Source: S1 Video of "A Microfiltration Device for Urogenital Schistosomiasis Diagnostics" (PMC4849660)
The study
The authors design a PDMS-on-glass microfluidic chip meant to isolate Schistosoma haematobium eggs from urine, and test its performance by flow simulation and experiment. The chamber holds a linear array of 15 trumpet-shaped traps, 100 µm high and 25 µm wide at their narrowest. Eggs are oval, about 140 × 60 µm, with a terminal spine.

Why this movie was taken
It is part of testing the device at different flow rates; here the flow is 300 µl/min. Eggs came from experimentally infected hamsters and were suspended in saline; whether this run used saline or urine is not stated. In the general method, a syringe pump withdraws fluid from the outlet. Brightfield, 2× objective, no stain, single panel showing part of the array. Flow direction is not stated for this movie. The caption gives 1 s intervals and a 200 s duration, but the file has 69 frames, so the real time per frame is unsure. Scale bar 500 µm.

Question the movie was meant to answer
What happens to eggs that reach the traps at this flow rate, and where in the array do they go?

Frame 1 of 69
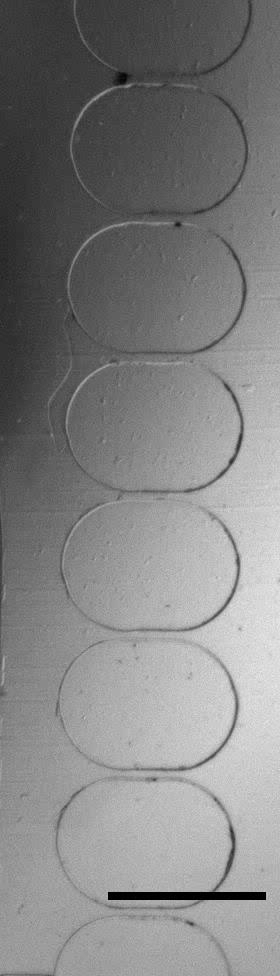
The system is a row of mechanical sieves for *Schistosoma haematobium* eggs. In an infected person, adult worms lay eggs in veins around the bladder; some cross the bladder wall into the urine, where finding them confirms infection. Each egg has a tough, cross-linked protein shell around a developing or mature larva, the miracidium. An egg cannot swim, so the flow decides where it goes, and saline is generally salty enough to discourage hatching.

Rounded PDMS pillars form the trap walls, and fluid passes through the gaps between them. About seven of the 15 gaps are in view, each roughly 25–30 µm wide by the scale bar. An egg about 60 µm across should enter the flared mouth and jam at the neck, unless drag squeezes its shell through. A lodged egg should also partly block its gap and divert flow, and later eggs, to neighbouring traps. The run tests whether traps hold eggs at 300 µl/min and which ones fill.

At this moment the visible traps hold no recognisable egg: no spined oval about 140 µm long sits in any mouth or neck. A dark speck in the uppermost gap is too small for a whole egg and is probably debris. A single still cannot reveal the flow direction.

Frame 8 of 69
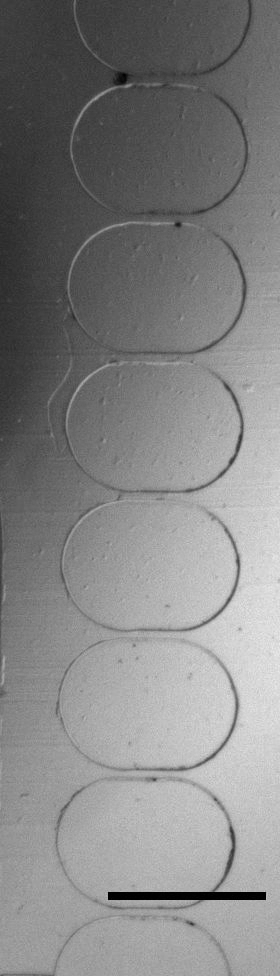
No egg has reached or lodged in the visible traps over this interval. Every mouth and neck still lacks a spined oval, and the dark speck in the uppermost gap has not moved, which fits debris stuck to the PDMS.

The empty traps do not yet show whether the sieve holds eggs. If the full 300 µl/min is shared evenly by 15 gaps 100 µm deep and 25 µm wide, the mean speed is roughly 13 cm/s in the necks and several mm/s in the open chamber. An egg carried at that speed would cross this field in a fraction of a second, so at about 1 s per frame the movie would mainly record eggs that stop. Either none has arrived here, probably because the suspension is dilute or eggs are going to other traps, or any that came passed through between frames. Nothing visible distinguishes these, and the flow direction remains unknown.

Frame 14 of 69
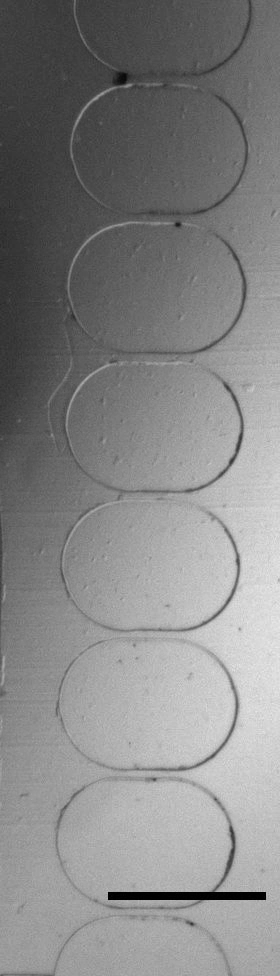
The traps have still captured no egg. Every neck and flared mouth in view stays free of one, and the specks on the pillar walls, including the larger one in the uppermost gap, hold their places. Because a jammed egg should stay put and remain visible from frame to frame, none has been retained here so far. Eggs passing too quickly to be recorded cannot be excluded.

No egg blocks a neck yet, but the speck spans most of the uppermost gap, so that trap probably already resists flow more than the rest. The other visible gaps should offer similar resistance, and there is no reason yet to expect flow to favour one of them. The specks' stillness says only that they are stuck. Nothing drifts through the chamber to show the flow's direction, or even to confirm from the images that fluid is moving.

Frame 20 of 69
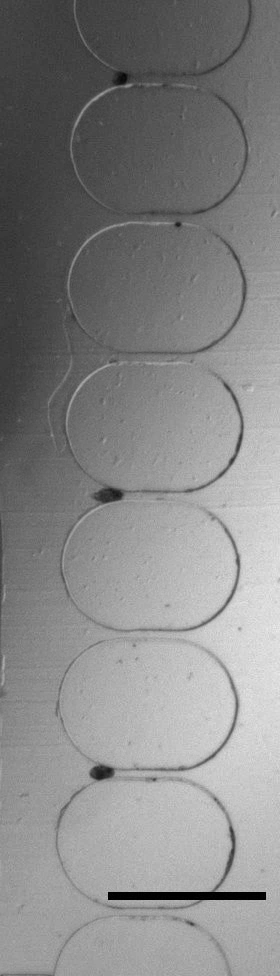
The traps have now caught their first probable eggs, two dark oval bodies that jammed at the neck entrances one after the other. The first plugs the second-lowest visible gap at frame 17, and by the next frame the second has plugged a gap two places along, leaving the trap between them empty. Neither was seen approaching, which fits transit faster than the frame interval, and neither has moved since, so their shells are resisting the drag so far.

Both stopped on the same side of the array, so fluid probably enters there and leaves on the other side. The second egg tapers away from the neck, probably toward a trailing spine, so it seems to have entered blunt end first. Both look shorter than 140 µm, roughly 80 and 100–110 µm by the scale bar. Tilt in a 100 µm deep chamber could shorten a full-sized egg only to about 115 µm, so the longer body could be a tilted or slightly small egg. Reported *S. haematobium* eggs are 100–156 µm long (PMC8741037), so the shorter body is less certainly an intact egg.

The skipped trap is compatible with flow diversion, but two arrivals could be chance.

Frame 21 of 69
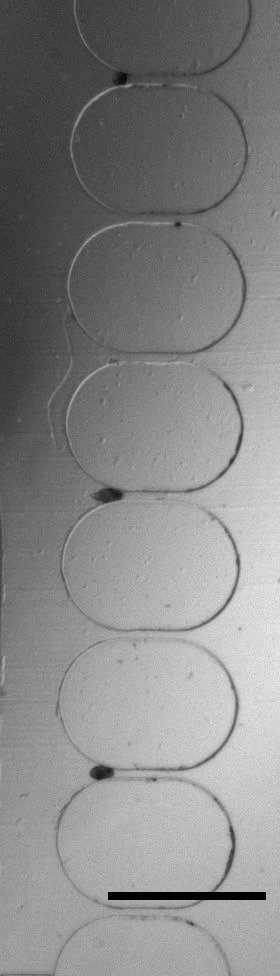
Both eggs stay wedged at their neck entrances, with no visible slip, rotation or deformation. Over this single interval their shells and the PDMS walls appear to balance the drag. No new egg has stopped, and the trap between them is still empty.

The dark speck in the uppermost gap, about 45 µm long, also sits at the neck entrance on the same side as the eggs and spans most of the gap. It may therefore be debris, or possibly an egg fragment, carried in by flow in the same direction before the movie began. That modestly supports the inferred direction, though fluid movement itself is still not visible. With three necks obstructed, the open ones should now carry more of the flow, but no further arrival yet tests this.

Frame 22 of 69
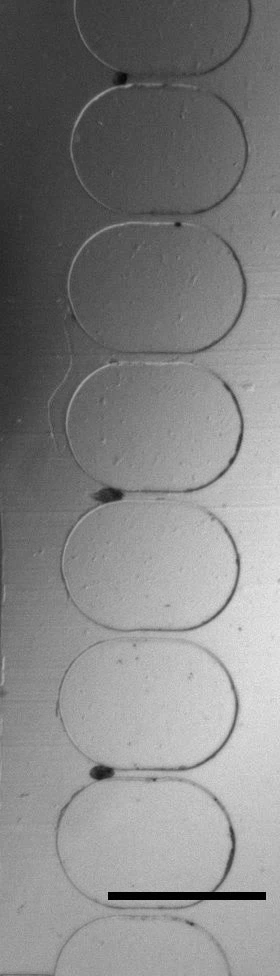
The two eggs are still held at their neck entrances, with no visible change in position, orientation or outline, and no new egg has stopped in the open traps. The system is unchanged over this interval, which extends the evidence that the shells resist the drag, though only by one frame.

A lodged egg probably does not seal its trap completely. The neck is 100 µm high and an egg is only about 60 µm across, so some fluid could still pass above or below it, and that leak would help keep the egg pressed into place. The thin, wavy strand on the eggs' side of the array also holds its shape, so it is probably a stuck fibre or a mark on the chip and says nothing about flow. The eggs' positions make the inferred flow direction likely, but no moving particle has confirmed it.

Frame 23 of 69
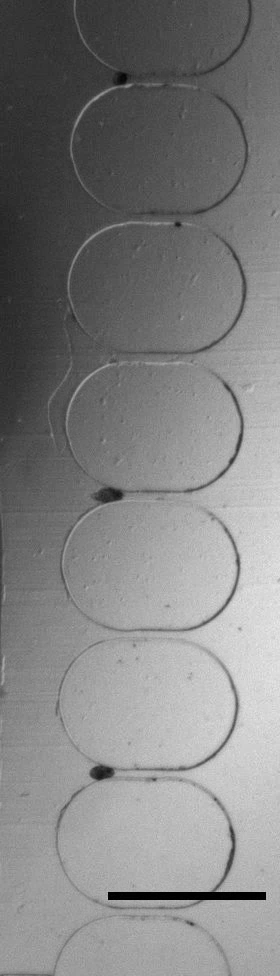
Both eggs remain held at their neck entrances, and no other visible trap has gained one. Neither egg has slid inward, backed out, turned or narrowed, so the system did not visibly change over this interval.

The hold is probably mainly geometric: each egg body measures roughly 50 µm across by the scale bar, wider than the 25 µm neck, so it could pass only if its shell or the PDMS walls gave way. Neither shows visible bending, although slow creep over a longer time is still possible. If the pump keeps total flow constant, blocked necks should raise the pressure drop across the whole array and press the lodged eggs harder. Two or three partly blocked gaps out of 15 would add only modestly to that load, so this is not yet a severe test of retention.

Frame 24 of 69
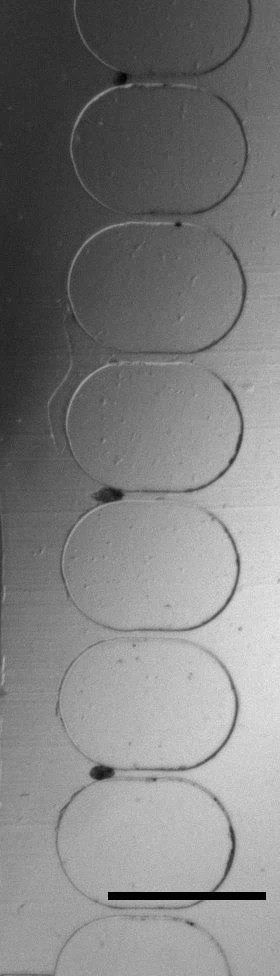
The array did not visibly change over this interval: both eggs stay seated at their neck entrances with the same outlines, and the open traps gain none. The shading near the uppermost pillars deepens slightly, but no edge or particle moves with it, so it is probably uneven illumination rather than material arriving.

The two eggs stopped close together in time, and no further egg has stopped here in the few frames since. That is compatible with eggs arriving irregularly from a dilute suspension, or with later ones lodging in the roughly eight traps out of view. Two captures are too few to separate these, or to show that partly blocked traps are steering eggs elsewhere.

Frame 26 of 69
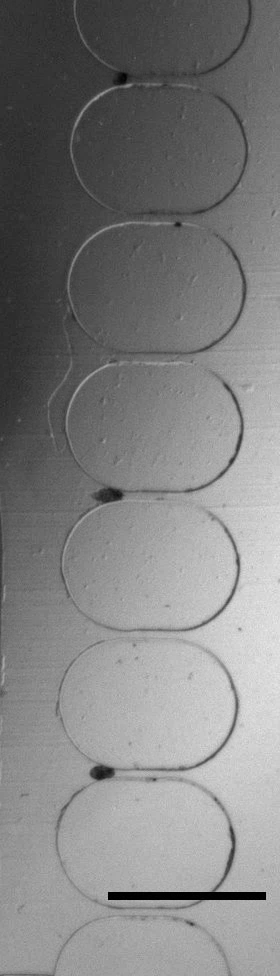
The traps continue to hold both eggs, and no other visible neck gains one. Neither egg advances, backs out or turns over these two frames, so the hold between shell and PDMS still shows no sign of yielding. Each shell also keeps its outline, with no visible split and no larva emerging. That fits intact eggs held by their width, although this magnification could not show a fine crack or say whether the miracidium inside is alive.

The thin strand beside the array also keeps its place and shape, including the small hook at its tip, which it already had before the eggs arrived. Nothing pulls it visibly toward a trap, so it is probably stuck along its length or is a mark on the chip, and it neither confirms flow nor gives its direction.

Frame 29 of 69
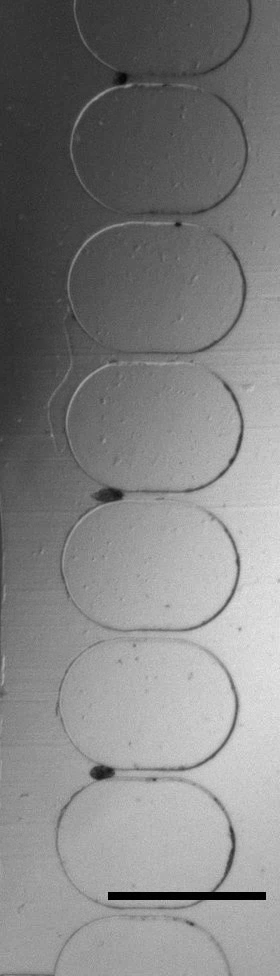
Both eggs remain trapped, with no slip, rotation or change of outline over these three frames, and no new egg stops in the open necks. The tapered egg keeps its leading end at the neck and its narrow end trailing in the flared mouth, so there is still no sign of the slow creep that a yielding shell or bending PDMS would produce.

This egg looks dark and slightly mottled inside, probably because its dense contents scatter and absorb the transmitted light. A developing embryo, a mature miracidium or degenerating tissue could all look like this at 2×, so its darkness does not tell us whether it is alive. The trap acts on the egg's width and stiffness, and should hold live or dead eggs alike if their shells are intact.

The strand also keeps its shape, so it still reports nothing about the flow.

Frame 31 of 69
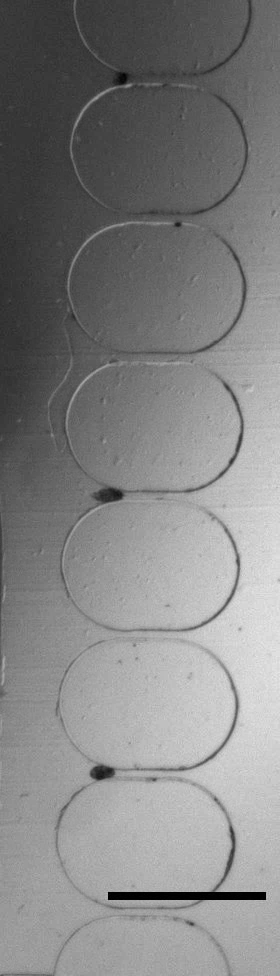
The two eggs stay jammed and no further egg is captured, so the system did not visibly change over these two frames. Both shells keep their outlines and seats at the neck entrances, and the pillar walls beside them show no visible bowing. At this load neither the shell nor the PDMS appears to give way enough to let an egg through.

The necks beyond the eggs, and the chamber on the far side, also show no egg or shell fragment coming to rest. That agrees with retention of these two eggs, but it is weak evidence about others, because anything that squeezed through would probably be swept away between frames. The five visible traps without an egg, including the one holding the dark speck, therefore still cannot tell us whether few eggs are arriving or some are going elsewhere.

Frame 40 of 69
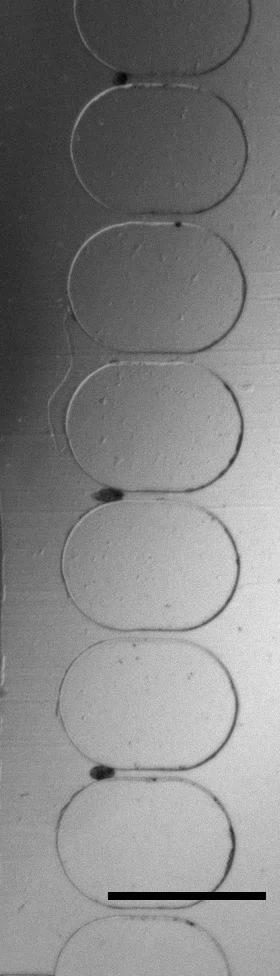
Both eggs remain jammed at their neck entrances through these nine frames, and no other visible trap catches one. Neither egg has moved by more than about 1 µm since capture or changed outline, so slow creep now looks less likely than it did at first. They have been held for about 22 frames, which is some 22 s at the captioned interval, or just over a minute if the 69 frames span 200 s. A stiff shell wedged against PDMS should hold this way, because contact with the walls balances the drag that keeps pushing on the egg.

The two captures came close together and have been followed by a long gap. Eggs may therefore be reaching the array in irregular clusters, perhaps because they are denser than saline and settle in the syringe or tubing. Later eggs could equally be lodging in traps out of view, or passing through unrecorded, and this interval cannot tell these apart.

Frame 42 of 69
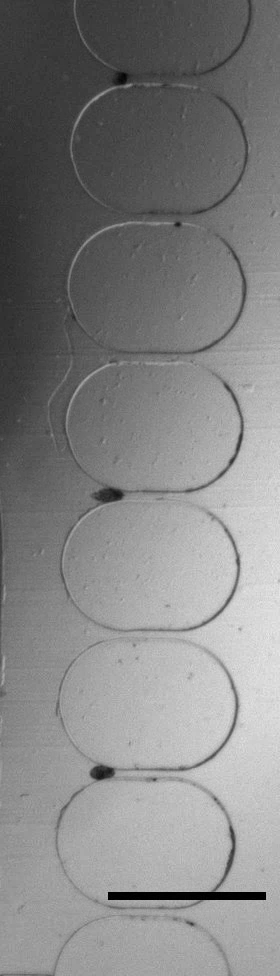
The two eggs stay jammed at their neck entrances, and the array did not visibly change over these two frames. Neither egg slips, turns or changes outline, and no new egg stops in the open traps, so retention simply continues under whatever load the pump is applying.

The thin strand crosses in front of the mouth of the open trap next to the tapered egg, and its bends stay the same. A loose, flexible fibre lying in the stream would probably be drawn toward that open neck, particularly if blocked neighbours were sending it extra fluid. Its stillness suggests that it is stuck to a wall along its length or lies outside the channel. It therefore neither supports nor weakens the idea of flow diversion, and there is no sign that it is catching eggs before they reach this trap.

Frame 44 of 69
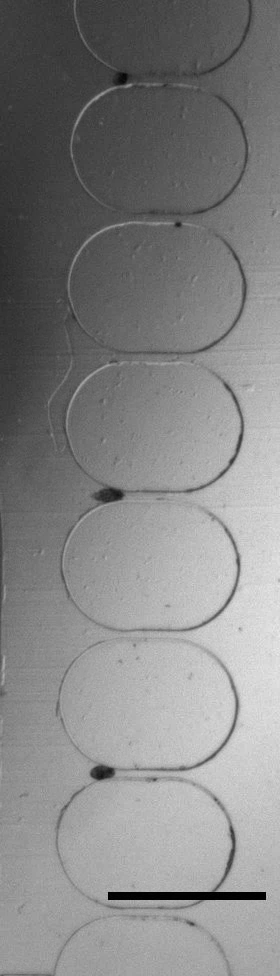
The two eggs remain wedged at their neck entrances, and no other visible trap gains one, so the array did not visibly change over these two frames. Downstream of the tapered egg, its neck stays clear of any advancing shell edge or released fragment, and the pillar wall beside it keeps its curve. A small dark mark in that neck also stays put, so it is probably stuck to a wall and cannot reveal whether fluid still leaks past the egg.

Stillness alone would look the same if flow had stopped, so these frames extend the time of retention without independently showing that the eggs are still under load.

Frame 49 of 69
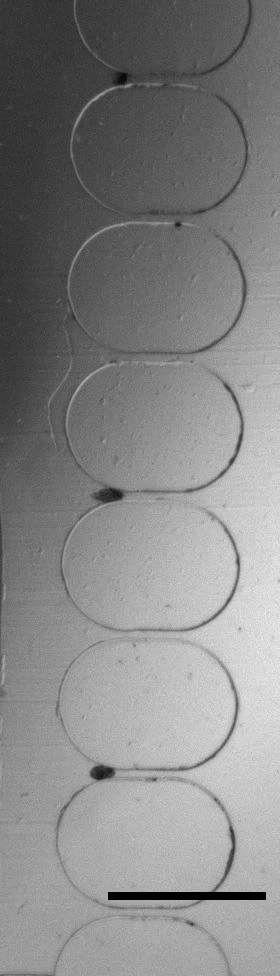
The two eggs remain lodged at their neck entrances through these five frames, and no other visible trap gains one. Neither egg slips, turns or changes outline, and the shading change near the upper pillars carries no moving edge, so it is probably uneven light. Retention now spans just over 30 frames, about 31 s at the captioned interval or roughly 90 s if the file covers 200 s.

Adhesion could add to the hold, because egg shells and PDMS can both pick up protein and debris that make surfaces sticky. Yet both eggs stopped where the gap becomes narrower than their bodies, and none has stuck to the rounded pillar faces in view. That favours wedging as the main cause, although two eggs are a small sample and only a reversed flow would test how firmly they are stuck.

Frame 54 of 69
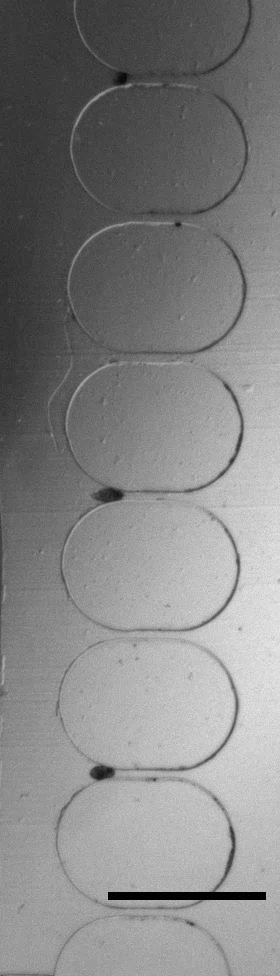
The two eggs stay wedged at their neck entrances through these five frames, and no other visible trap catches one. Neither egg slips, turns or changes outline, so retention now spans about 36 frames, roughly 36 s at the captioned interval or about 105 s if the file covers 200 s.

Both eggs lie with their long axes along the necks. Fluid speeding up into a narrowing mouth tends to turn an elongated particle lengthwise, so the flow probably aligned them before they jammed, although the approach was not recorded and contact with the walls could also have turned them. This matters for the sieve, because an egg arriving end-on presents its smallest width, and these two were still too wide to pass.

The strand, including its tip, stays still and so gives no sign of fluid moving past it.

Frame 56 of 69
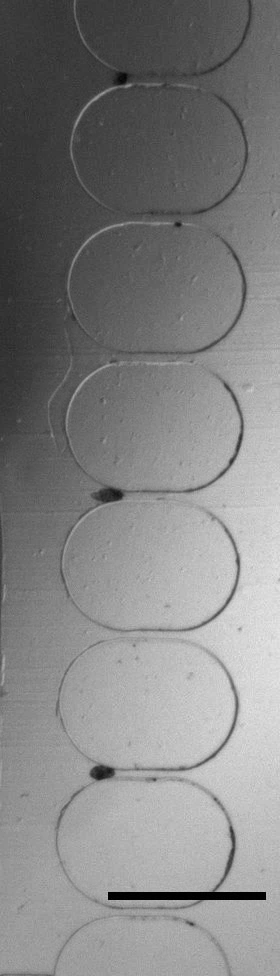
The two eggs stay wedged at their neck entrances, and no other visible trap gains one. Neither egg slips, turns or changes outline, and the stretch of chamber beyond the shorter egg shows no fragment coming to rest, so retention simply continues.

The thin strand does not move either: its tip stays within about 1 µm of its earlier place and its bends are the same. A loose fibre with a free tip would probably sway in moving fluid, so the strand is more likely stuck to a wall along its whole length or lies outside the stream. Its stillness therefore does not show that the pump has stopped, and it gives no sign that the eggs are still loaded. Only a new arrival at the traps could show that.

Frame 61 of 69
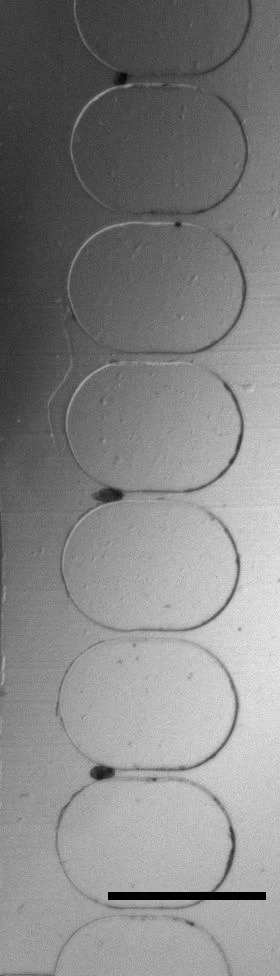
The two eggs stay wedged at their neck entrances, and no other visible trap gains one over these five frames. Neither egg slips, turns or changes outline, so retention now spans about 43 frames: roughly 43 s at the captioned interval, or about 125 s if the file covers 200 s.

If the pump has held 300 µl/min throughout, about 0.2 to 0.6 ml has crossed the whole array since the first capture. Standard urine filtration counts eggs per 10 ml (PMC12943404), which would take over half an hour at this rate, so the shells have been tested over only a small part of a diagnostic sample. Two eggs in this part of the array also cannot serve as an egg count, because the starting number and the traps out of view are unknown.

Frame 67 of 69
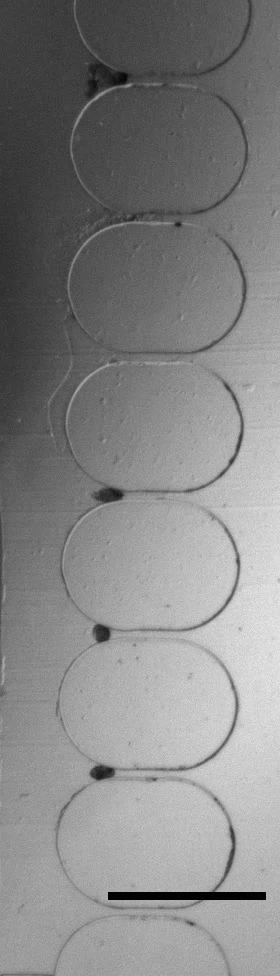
The array is collecting material again. At frame 64 irregular dark matter piles onto the speck in the uppermost gap, while a faint, mottled mass spreads along the next mouth and into its neck. One frame later, a compact dark body plugs the empty trap between the two held eggs and then stays put. At frame 67 a second lump joins the pile in the uppermost gap. These arrivals stop on the eggs' side, strengthening the inferred flow direction. They also show that fluid is still delivering material, so the two unmoved eggs are probably still under load.

The new body is only about 55–65 µm across and nearly round. A 140 µm egg could not stand upright in a 100 µm chamber to look this short, so it may be a small egg seen nearly end-on, a broken one or another particle. The pile in the uppermost gap keeps its first part in place as the new lump adds to it, so it grows by accumulation. Its ragged outline suggests tissue debris or mucus. Filling of the previously skipped trap fits flow diverted from blocked neighbours, but does not prove it.

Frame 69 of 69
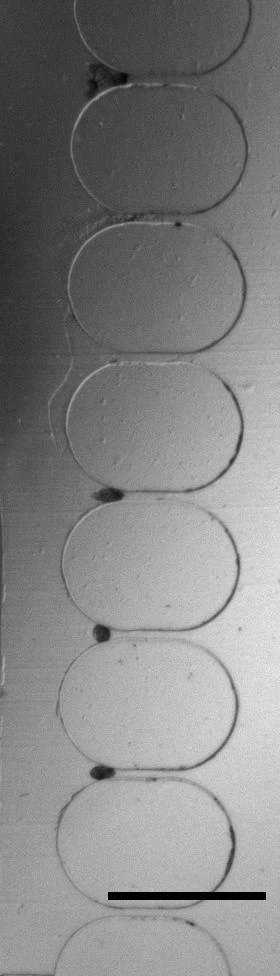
The array holds all its material without visible change: the two eggs, the compact body between them and the debris in the upper two gaps keep their places. The eggs have now stayed seated for just over 50 frames, about 51 s at the captioned interval or roughly 150 s if the file spans 200 s. The third body's hold is still tested only briefly.

Five of the seven visible gaps now contain material and two look open. In this part of the array, arrivals stop at neck entrances, and neighbouring traps fill out of order. That fits wedging by width, with partial blockage perhaps redirecting flow, but there are too few captures to establish a filling pattern. Escapes between frames and traps out of view leave capture efficiency unknown.

The three compact bodies differ in size, and tilt alone does not explain it. The longest, at 100–110 µm, is close to a tilted full-sized egg. The other two are too short for one, so they are probably small or damaged eggs, or not eggs.

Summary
The chip sieves *S. haematobium* eggs by width: flow carries these non-swimming eggs into flared PDMS mouths, and stiff-shelled eggs wider than the 25 µm neck should wedge there. Through frame 16, no visible trap caught one. At frames 17 and 18 (about 16–17 s at the captioned interval, or 46–50 s if the file spans 200 s), two dark, egg-like bodies jammed one after the other, leaving an empty trap between them. Both then held for just over 50 frames (about 51 or 150 s), moving no more than about 1 µm and keeping their outlines. Wedging probably explains this, with adhesion a possible helper. At frame 64 (about 63 or 183 s), irregular debris collected in the upper two gaps. One frame later a compact body plugged the trap between the held bodies, and at frame 67 a second lump joined the uppermost pile. All arrivals stopped on the same side, so fluid probably enters there. By frame 69, five of seven visible gaps held material. Early arrivals may have diverted flow to neighbours, but no flow was measured.

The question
The movie answers this partly. Two probable eggs stop at the neck entrances and stay through the end (frames 22, 31, 49 and 69), so the traps can hold such bodies at a nominal 300 µl/min. In the study's run at 3000 µl/min, by contrast, elongated bodies advance into the necks and one neck loses the two it held, so retention probably depends on the pressure drop. Here the bodies lodge two gaps apart, and the gap between them fills only near the end (frame 65), so visible traps do not fill in strict order along the array. That fits diversion around partly blocked necks, but three compact bodies are too few to separate it from chance. Capture efficiency remains unknown: about eight traps are out of view, approaches were not recorded, and an egg squeezing through could escape between frames. Egg identity is also uncertain, especially for the third body.

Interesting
1. The captured bodies are small: roughly 100–110 and 80 µm long, and the last only 55–65 µm and nearly round, against the stated 140 µm. Tilt could nearly account for the first, but not the others. Eggs do vary: in related *S. haematobium–bovis* hybrid eggs from hamsters, length ran from 74 to 171 µm (PMC8741037). The shorter bodies could be small, immature, degenerating or broken eggs, or the smallest could be host material. The size difference is fairly certain, its cause is not. Measuring eggs in the starting suspension and imaging trapped ones at 20× for spine, shell and miracidium would test this.

2. One egg appears to have lodged blunt end first, with a tapered, probably spined end trailing. Its asymmetric shape might favour that orientation and so affect wedging. The shorter body narrows toward the neck instead, so confidence is low. High-speed imaging of many captures, scoring spine direction, would test it.

3. Ragged debris and the third body arrived one frame apart after a long quiet spell, and more debris followed two frames later. Hamster tissue or mucus might carry eggs in clusters and clog necks. The close timing is visible, but association is a guess. Imaging upstream, staining for DNA and mucins, and comparing washed with unwashed eggs while recording pressure would test this.

